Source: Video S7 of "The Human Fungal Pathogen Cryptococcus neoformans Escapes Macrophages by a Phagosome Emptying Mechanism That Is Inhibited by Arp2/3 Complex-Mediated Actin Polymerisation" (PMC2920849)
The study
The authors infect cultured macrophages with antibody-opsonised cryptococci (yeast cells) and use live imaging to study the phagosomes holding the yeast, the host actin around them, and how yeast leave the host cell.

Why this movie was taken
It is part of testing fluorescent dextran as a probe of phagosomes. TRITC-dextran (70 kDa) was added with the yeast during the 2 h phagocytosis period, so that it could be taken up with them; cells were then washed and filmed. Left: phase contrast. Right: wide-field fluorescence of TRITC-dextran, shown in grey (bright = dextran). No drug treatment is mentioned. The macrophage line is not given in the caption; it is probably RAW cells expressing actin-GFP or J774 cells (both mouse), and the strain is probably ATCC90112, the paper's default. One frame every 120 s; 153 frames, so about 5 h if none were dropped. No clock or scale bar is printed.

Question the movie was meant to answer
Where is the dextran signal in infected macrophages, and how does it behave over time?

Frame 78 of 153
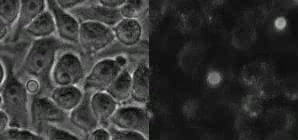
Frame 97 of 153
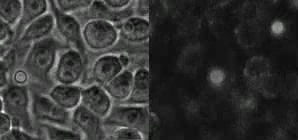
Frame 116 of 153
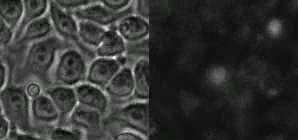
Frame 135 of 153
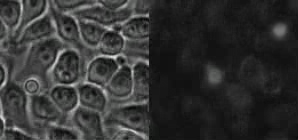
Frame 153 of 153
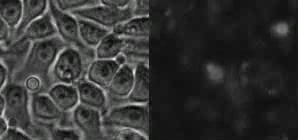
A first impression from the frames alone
A sealed phagosome gains a second dextran-filled lobe while a second small body appears beside the yeast. Seen: the central disc is round until about frame 100, has a shoulder by 105-109, and is clearly asymmetric from 131 to 153. In phase contrast, granules and then a second small rounded body lie on the same side. Dextran does not spread abruptly into the host. Inference: the yeast may be budding inside a phagosome whose membrane expands without leaking, so new membrane must be supplied. Fusion of a dextran-loaded lysosome or an outpocketing of the phagosome would look similar. The change comes before the release that Video S8 appears to show, so it may be an early structural sign of exit.

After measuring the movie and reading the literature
Dextran-filled yeast compartment bulges before the yeast escape
In one host cell, the fluid-filled compartment around a swallowed yeast grows a bulge hours before the yeast escapes, and the authors' own figure shows this and says such compartments enlarge as the yeast multiply.

The decisive tests are missing: there is no membrane marker, yeast-wall dye or confocal stack of this phagosome. Whether membrane is supplied, or a bud fills the lobe, is therefore untested. What can be measured is shape and dextran.

A macrophage holds one yeast in a phagosome that first looks like a thin bright shell of dextran. In this movie 1 of 2 such phagosomes gains a measurable lobe. It is nearly circular through frame 99 and reaches an elongation of 1.41 at the end; the other stays at 1.15 or below from frame 46. Signal just outside the shell exceeds baseline by 3 SD in 43 of 43 frames after 110, against 0 of 43 for the second phagosome, and it persists in all 16 of those frames that are in focus. Some measurements are weaker. A stricter side-to-side difference passes in only 22 of 43 frames, and one defocused earlier frame mimicked a lobe. Onset at 105-109 rests on images such as frame 109. The second body in phase is only suggestive, and the lobe follows the cell's left edge rather than clearly facing inward.

Lobe and shell are probably one lumen. Both disappear between S8 frames 18 and 19 while the second phagosome and a neighbouring cell are unchanged (1 of 1 expulsion). Whether dextran was added is unclear: the total is flat relative to the second phagosome, but is 16% above its own extrapolated fading when the lobe appears, then returns. Vesicle fusion stays open.

The cause is inferred. Several rounded bodies, at least two yeast-like, are present after expulsion, fitting multiplication. Against a lobe filled by a bud, it is 1.48 times brighter than the shell in early S8 and mostly lacks a yeast-sized hole.

It is a poor sign of imminent exit. By eye the second phagosome also becomes lobed, yet is not emptied by the end of S8. The expelled one was lobed over 4.5 h beforehand. The one phagosome in S9, the only other cell, lost dextran without a visible lobe.

Figure S6B of the source paper prints this same sequence, and its legend states that increasing numbers of cryptococci enlarge the phagosome. Spacious multi-yeast phagosomes were already known, and phagosome expansion by lysosome insertion is described for Candida. Only the lobe's shape and timing in one phagosome are unreported, so the finding is genuine but ordinary.

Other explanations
1. Separate endosome beside, above or below the phagosome (about 15%). For: wide-field optics; a second small dextran vesicle beside it at 4:52 in Figure S6B. Against: both parts vanish in one interval (1 of 1).
2. Fusion of dextran-loaded vesicles as a contributor (about 35%, compatible with the best explanation). For: puncta nearby at 103-113; total 16% above extrapolated fading at 109-117. Against: excess gone by 127; ratio to the other phagosome flat at 1.04-1.09; no fusion event resolved.
3. Tilt or defocus alone (about 5%). For: focus change after 130; frame 97 mimics a lobe. Against: 16 of 16 later in-focus frames keep it; visible in S8 and Figure S6B.
4. Leakage to the host (under 5%). Against: no background jump; lobe stays discrete to expulsion.
5. Early sign of exit (about 5%). For: 1 lobed phagosome was expelled. Against: of 2 lobed phagosomes only 1 is expelled by the end of S8; the lobe is present at 4:52 and expulsion comes at 9:28-9:31, over 4.5 h later.

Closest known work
Nearest: PMC2920849 (source; passages and figures opened): same cells, two-part phagosome printed, enlargement attributed to yeast number. Left as new: only the lobe's shape, timing and brightness in one phagosome.
PMC1988836 (opened, passages): replication with polysaccharide vesicles and spacious phagosomes holding several cryptococci. Same enlargement; no dextran lobe.
PMC2535564 (opened, passages): cryptococcal phagosomes fuse into single large ones. Same as the fusion idea; differs in fusing yeast phagosomes.
PMC7713255 (opened, passages): lysosome insertion expands the Candida phagosome and keeps it intact. Same membrane-supply principle; different fungus, with hyphae.
PMC10581180 (opened, passages): repair machinery is recruited to phagolysosomes expanding around Candida hyphae. Same principle; different fungus.
PMC11050866 (opened, passages): permeability and vomocytosis time-lapse in J774 with LysoTracker; no lobe in the passages read.

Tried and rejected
Focus or tilt as sole cause: rejected by 16 of 16 in-focus frames after 110, S8 and Figure S6B. Lamp or focus jump at expulsion: rejected by the unchanged second phagosome. Separate vesicle: disfavoured. Delivery: not excluded (transient 1.16). Leakage: no diffuse rise. Repeated frames and saturation: none at the relevant times. Onset at 105-109 by side-to-side difference alone: not supported (1 of 11 frames). Second phagosome as an unlobed control: valid for S7 only. Frame-to-clock matching: by eye only. S8 7-18 sector measure: unreliable centre, not used.

